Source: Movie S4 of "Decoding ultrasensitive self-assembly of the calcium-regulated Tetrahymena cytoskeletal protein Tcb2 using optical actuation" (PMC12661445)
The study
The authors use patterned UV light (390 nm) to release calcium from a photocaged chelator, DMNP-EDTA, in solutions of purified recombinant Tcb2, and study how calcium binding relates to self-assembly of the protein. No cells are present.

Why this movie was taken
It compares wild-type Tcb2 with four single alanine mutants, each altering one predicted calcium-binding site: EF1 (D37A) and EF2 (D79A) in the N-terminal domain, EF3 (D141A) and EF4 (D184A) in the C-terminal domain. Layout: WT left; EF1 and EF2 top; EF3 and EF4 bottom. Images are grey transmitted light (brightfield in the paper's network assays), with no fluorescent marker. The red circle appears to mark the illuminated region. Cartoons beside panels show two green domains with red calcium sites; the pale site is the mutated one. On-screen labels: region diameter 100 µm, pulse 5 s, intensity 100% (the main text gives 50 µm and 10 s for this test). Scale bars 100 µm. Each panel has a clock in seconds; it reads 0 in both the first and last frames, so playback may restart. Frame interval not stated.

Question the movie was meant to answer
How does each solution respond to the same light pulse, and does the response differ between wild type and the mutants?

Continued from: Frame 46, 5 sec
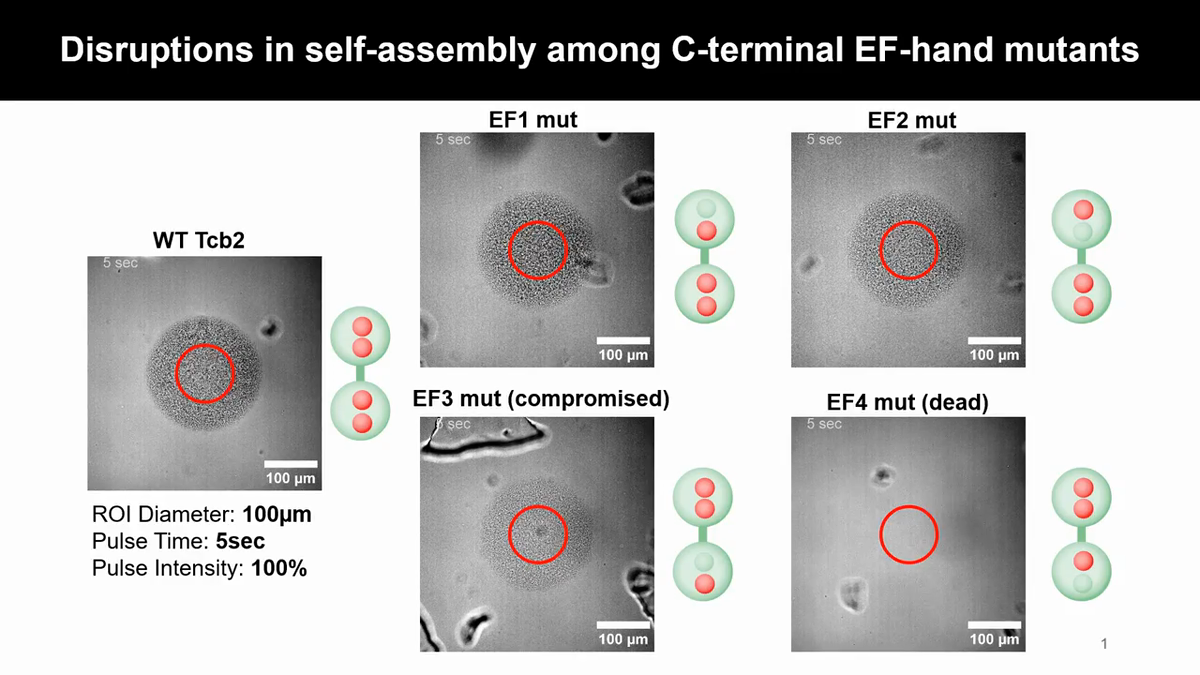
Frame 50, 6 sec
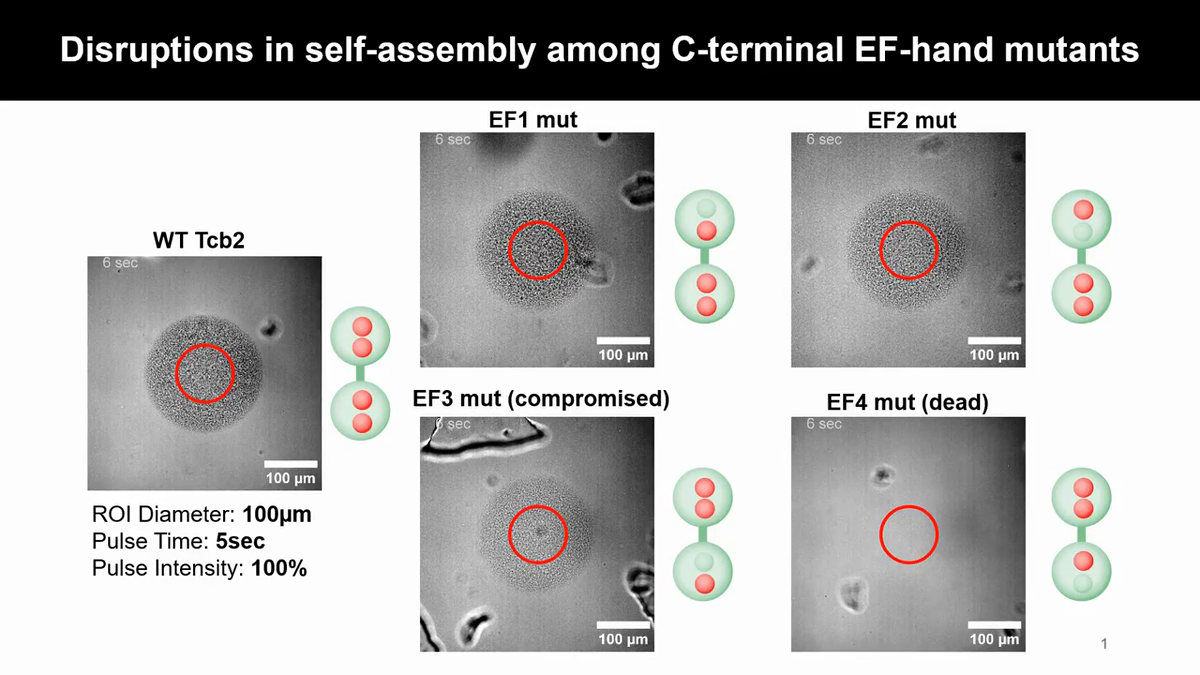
Wild-type Tcb2 is still adding assembled protein at its edge after the light has gone off: its granular disc's edge moves out by only two or three micrometres, EF1's and EF2's by about as much, and EF3's by slightly less. Calcium freed during the pulse is probably still diffusing outward and bringing protein at the rim to the level needed to join, although slow growth of assemblies already seeded there would look the same. Because the edge moves after the pulse, scattered UV acting at that moment cannot be driving it. The small step probably reflects a calcium supply that is no longer renewed and is thinning as it spreads and is captured.

EF3's disc is still fine-grained and faint, but its grains are sharpening, by a larger share than wild type's, so its assembly is also still under way and has not yet caught up. EF4's circle stays free of grains, which argues against a delay of a fraction of a second, but not against a slower response. No disc has begun to dissolve.

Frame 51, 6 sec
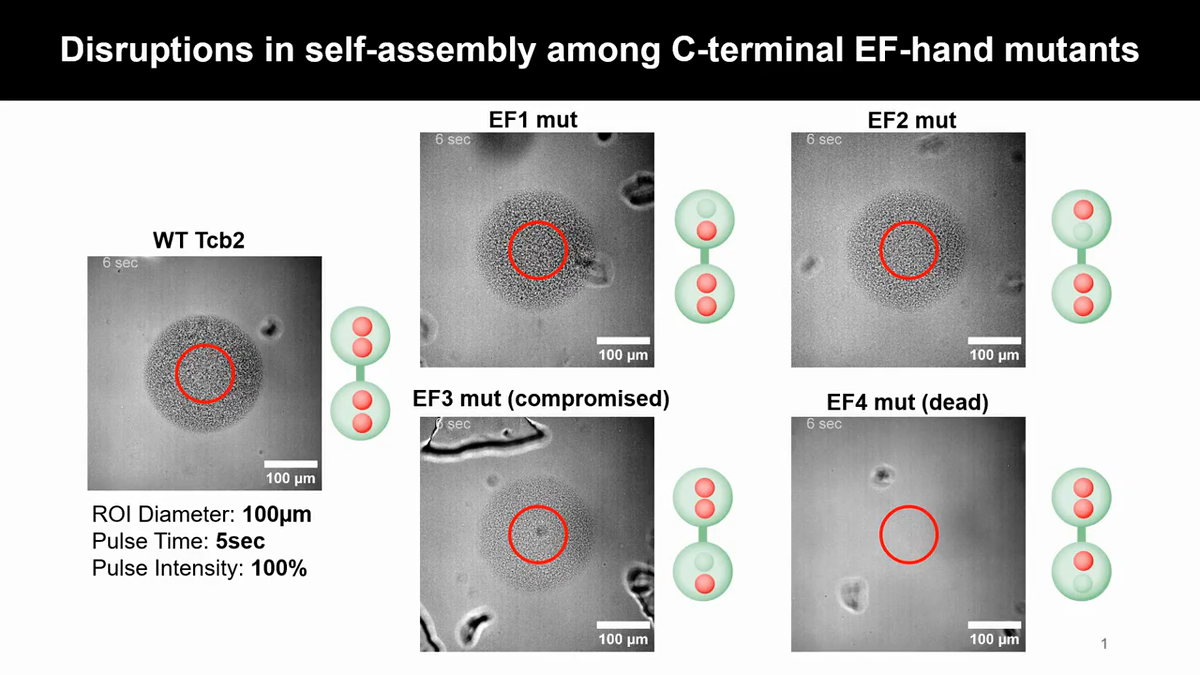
Wild-type Tcb2 and the three mutants that assembled hold their networks after the pulse without visible change, but only about an eighth of a second has passed. At the few micrometres per second at which the edges were advancing just before, they would move by less than a micrometre in this time, so the stillness neither shows nor suggests that growth has paused. None of the discs thins or breaks up.

The wild-type grains inside the once-lit circle look paler than those beside them, but the fluid there was also brighter before the pulse. Allowing for that, the circle has darkened about as much as the band around it, so protein probably joined to a similar extent in both. In EF1 the circle has darkened most, as expected if assembly is greatest where calcium was released. Darkness in transmitted light also depends on focus and thickness, so it is not a direct measure of protein amount.

EF3 remains faint and EF4 without grains, so their ranking is unchanged.

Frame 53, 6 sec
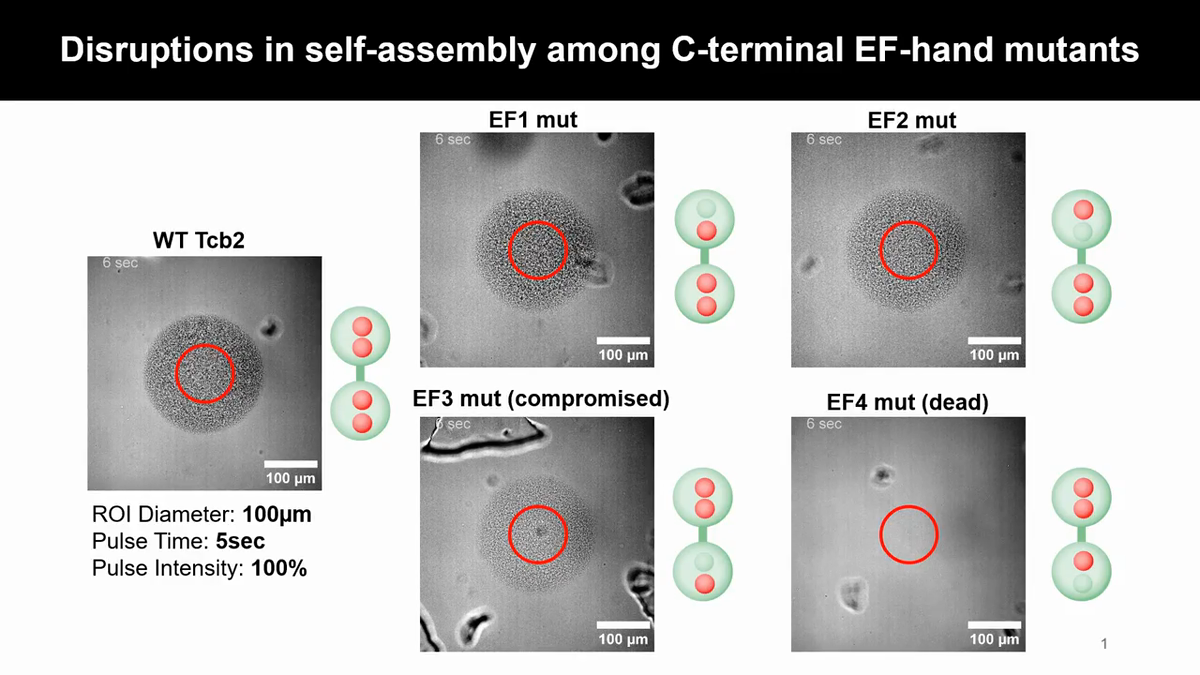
The wild-type, EF1, EF2 and EF3 networks have barely changed: their discs keep the same grain and their width to within a micrometre or two, EF3's remains the faintest, and EF4's circle still holds no grains. Every clock still reads six seconds, and only about a quarter of a second has passed. The near stillness therefore cannot show that the networks are stable, or that growth at the rim has stopped.

It also cannot test how the networks come apart. DMNP-EDTA that is intact and not carrying calcium should in time pull calcium back off the protein, and a mutant with weakened sites might then lose its network sooner than wild type. EF3 would probably be the most informative one to watch, but nothing yet shows it dissolving.

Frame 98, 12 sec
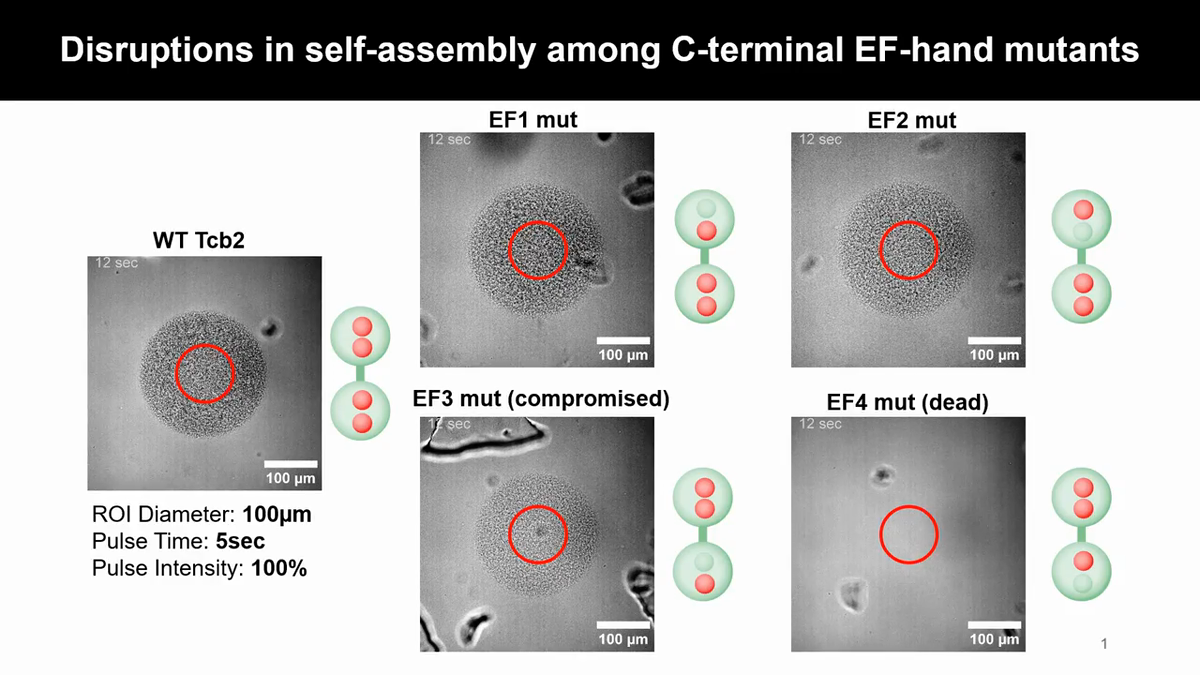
Wild-type Tcb2, EF1, EF2 and EF3 are still assembling about seven seconds after the light went off, so the stillness at six seconds was not a stop. Each network's edge has advanced outward, by roughly 10 to 18 µm in six seconds, several times more slowly than during the pulse. This fits calcium diffusing out from a fixed, thinning supply, although growth from seeds already at the rim is not excluded.

EF1 and EF2 have widened more than wild type, reaching about 255–260 µm against its 245 µm. With one binding site weakened, these proteins may capture less calcium and let it travel farther, but unequal protein or calcium release could do the same.

Grains near the rim have become more distinct in all four networks, and are strongest in EF1, probably as neighbouring assemblies join or add protein. EF3 has widened about as much as wild type, to about 235 µm, and its grains are clearer, but it remains much fainter and has not caught up. EF4 still shows no grains, making a delay of a few seconds a weaker explanation. No network is clearly dissolving yet.

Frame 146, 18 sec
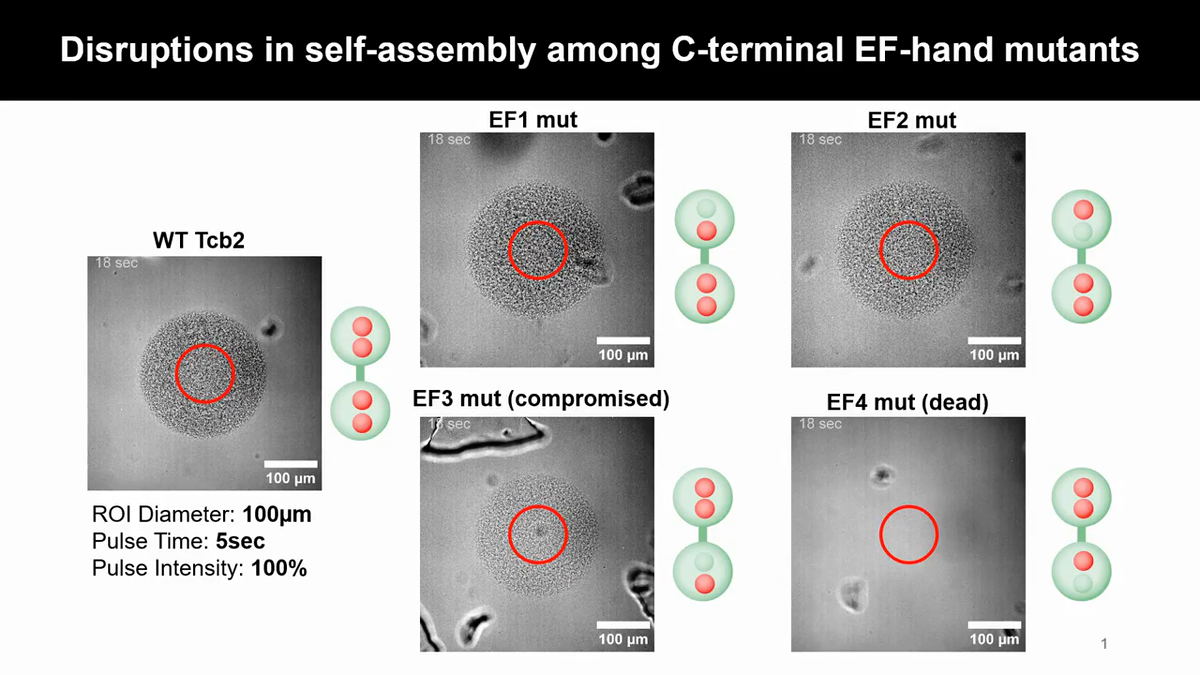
The wild-type and EF3 networks have stopped spreading by thirteen seconds after the light went off, while EF1's and EF2's edges have crept out by about 4 µm, much less than over the previous six seconds. Free calcium could diffuse tens of micrometres in this time, so the stalled edge probably marks where its level has fallen too low to bring in new protein, through dilution and capture by calcium-free chelator and by Tcb2. Local shortage of unassembled protein could also slow growth.

All four networks have also begun to thin. Compared with the same fluid before the pulse, they darken it less than six seconds ago: by about 15 percent less in EF3, 9 percent in wild type and 5 percent in EF1 and EF2. The unlit fluid has not brightened to match, so the lamp is not the cause. Protein is probably starting to leave as calcium is lost, though looser packing could also let more light through.

EF3, already the faintest, thins fastest, so it is not simply late. EF4 still shows no grains, so any visible response would have to be much slower than wild type's.

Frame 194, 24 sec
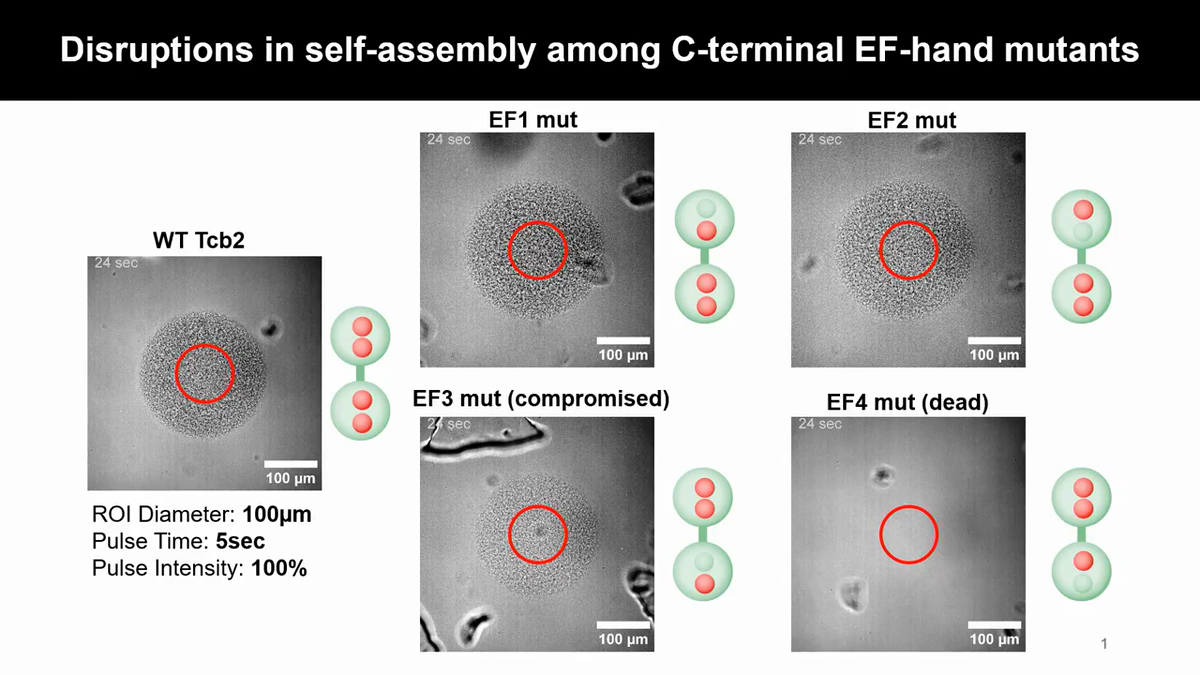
Wild-type Tcb2, EF1, EF2 and EF3 keep their outlines but go on thinning nineteen seconds after the light went off. No edge has moved by more than a micrometre or two, which supports the earlier reading that free calcium at the rim has fallen too low to bring in new protein. Meanwhile the darkening each network causes has fallen by a further 7 to 9 percent in wild type, EF1 and EF2, and by nearly 20 percent in EF3.

In wild type and EF3 the outer part pales faster than the centre, and its grains lose contrast. Loss from the outside in is what one would expect if calcium escapes outward, or calcium-free DMNP-EDTA comes in from the unlit fluid and takes it. The grains do not move inward, so large-scale contraction is not drawing the rim in.

EF3 therefore differs from wild type in how long its network keeps its density as well as in how much assembles, as might be expected if its weakened site lets calcium go sooner. EF4 shows no grains.

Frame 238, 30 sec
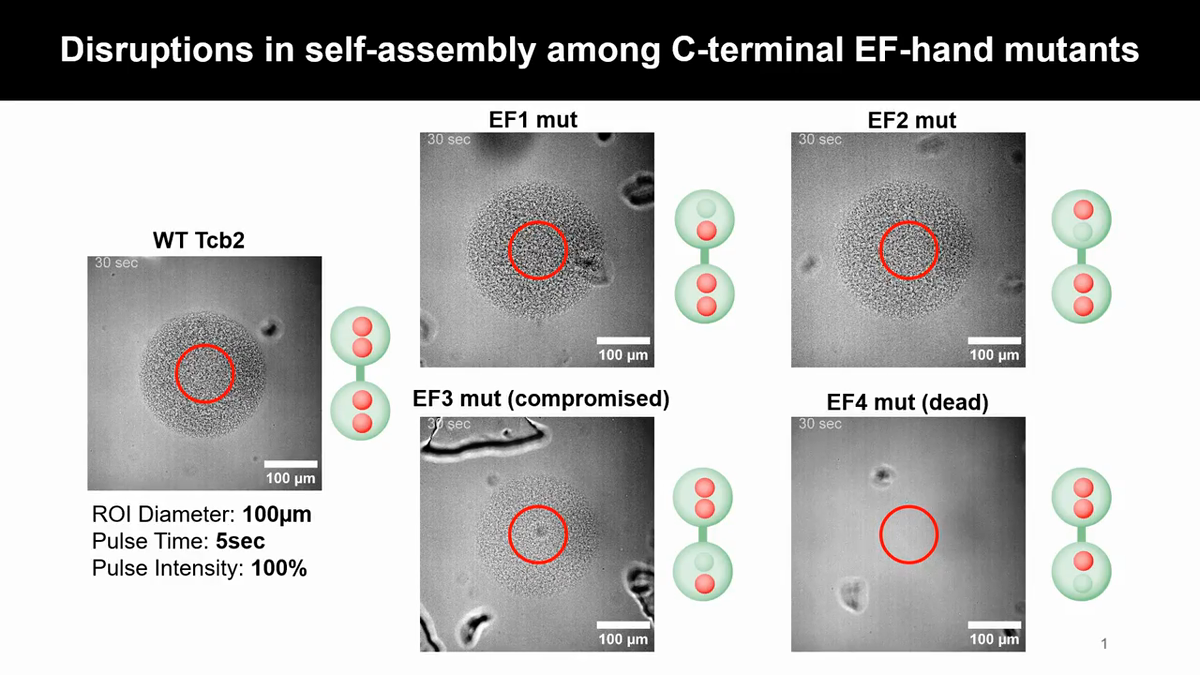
Wild-type Tcb2, EF1, EF2 and EF3 continue to thin slowly within nearly fixed outlines about 25 seconds after the light went off. Over these six seconds the darkening they cause falls by about 7 to 9 percent in wild type, EF1 and EF2, and 15 percent in EF3. EF1 and EF2, the last to creep outward, now also keep their edges to within measuring error.

Since 12 s wild type's centre has lost only about a tenth of its darkness and its outer band more than a third, so the loss still works inward from the rim.

Calcium leaves many EF-hands in other proteins within seconds or less, so loss this gradual probably means that freed calcium is often rebound, that joining slows its release, or that molecules stay joined for a while without it. The last fits other work on Tcb2, in which calcium leaves rapidly once the light is off and the network then dissolves slowly (PMC13035854).

EF3 has kept only about 60 percent of its 12-second darkness, against 75 percent in wild type. EF4 shows no grains, leaving even less room for a merely delayed response.

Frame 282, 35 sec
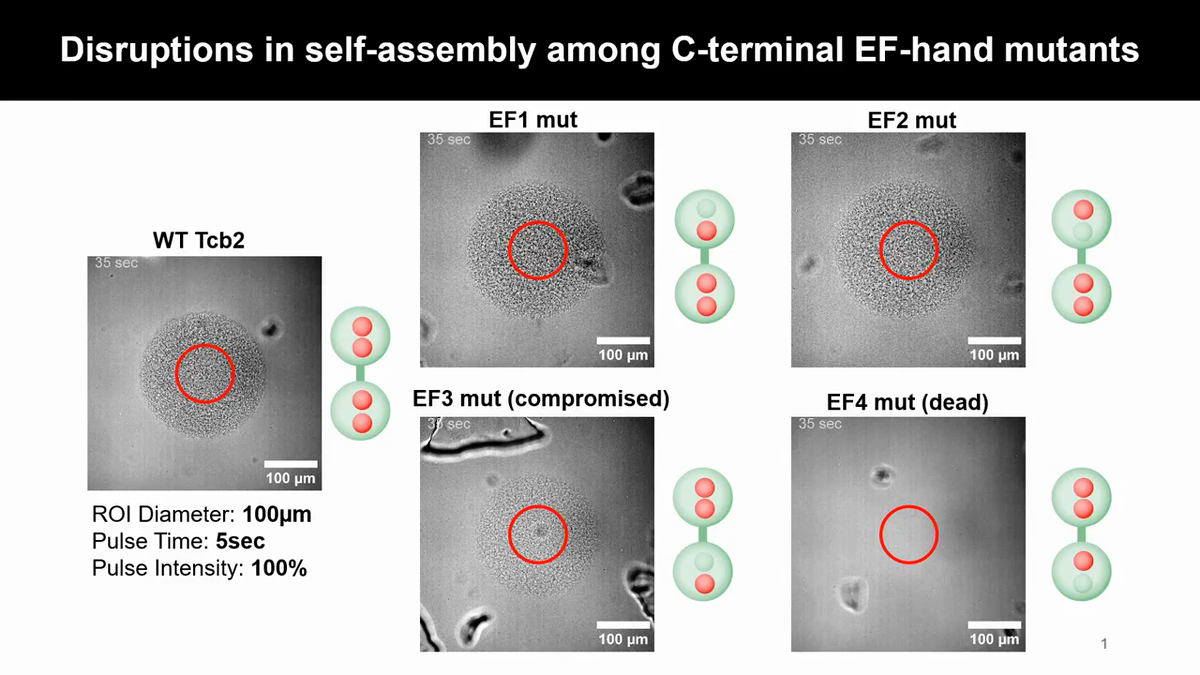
Wild-type Tcb2, EF1, EF2 and EF3 are still visible about 30 seconds after the light went off, but all are paler than at 12 s. Allowing for the uneven lighting, wild type darkens the fluid about a third less than it did then, EF1 and EF2 about a quarter less, and EF3 only half as much. The assembled state thus outlasts the five-second pulse about sixfold while slowly losing material, or at least density.

The remaining protein stays in place: over these last seconds the grain pattern neither spreads outward nor is drawn inward. Small unattached aggregates would be expected to wander by a few micrometres over this time, so the grains are probably linked together, too large to diffuse far, or stuck to the chamber surface. Brightfield cannot separate these.

EF3, which started faintest, has lost the largest share, so its weakened site probably makes the network less stable as well as sparser. EF4 still shows no grains. Whether the others would dissolve completely is untested, because none has gone by this time.

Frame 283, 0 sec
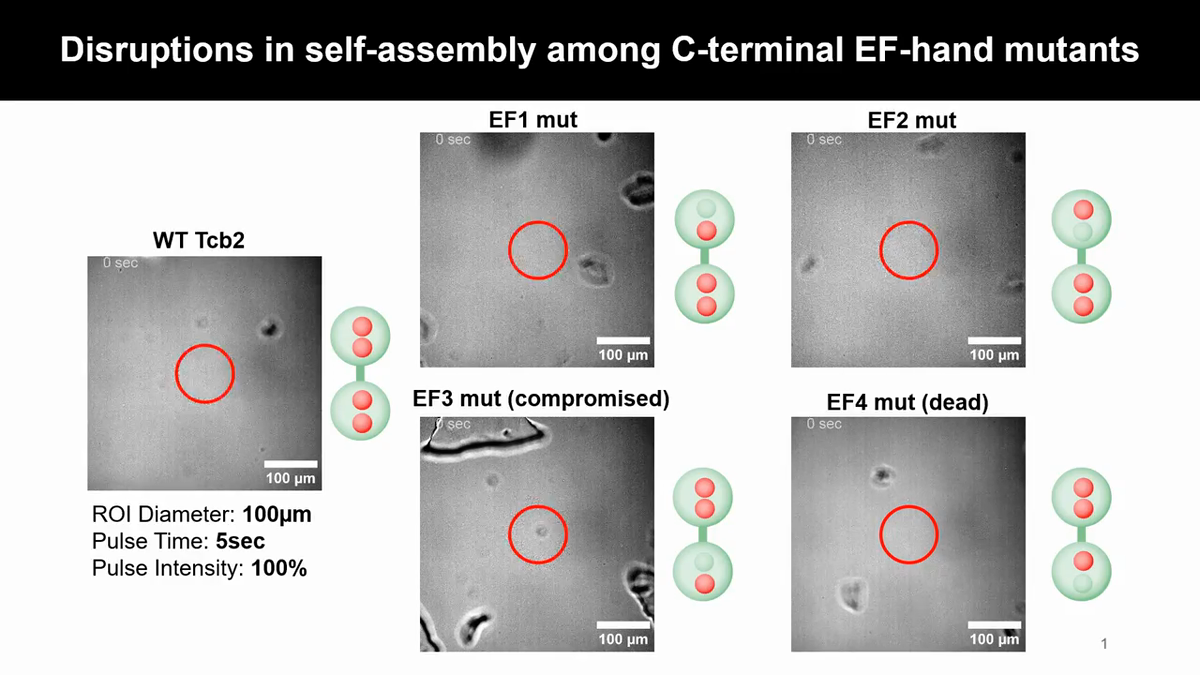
The wild-type, EF1, EF2 and EF3 networks have not suddenly dissolved: all the clocks are back at zero and the same older bodies sit in the same places, so playback has restarted at the pre-pulse state. The record therefore ends at 35 seconds with all four networks thinner but still present, and complete disassembly remains untested.

Set against this start, the discs are clearly new assembly, since wild type, EF1 and EF2 begin with uniform fluid where networks later stand. EF3 begins equally clear apart from its spot, and ends with a faint network. EF4 looks the same before the pulse and 30 seconds after it.

Assembly thus tolerates losing either N-terminal site singly, is weaker and fades faster without EF3, and is not visible without EF4. Calcium binding at the C-terminal domain probably exposes or shapes the joining surface. However, the D184A change could instead misfold that domain, and this movie measures neither calcium binding nor folding, nor does it show that protein and calcium release were equal.

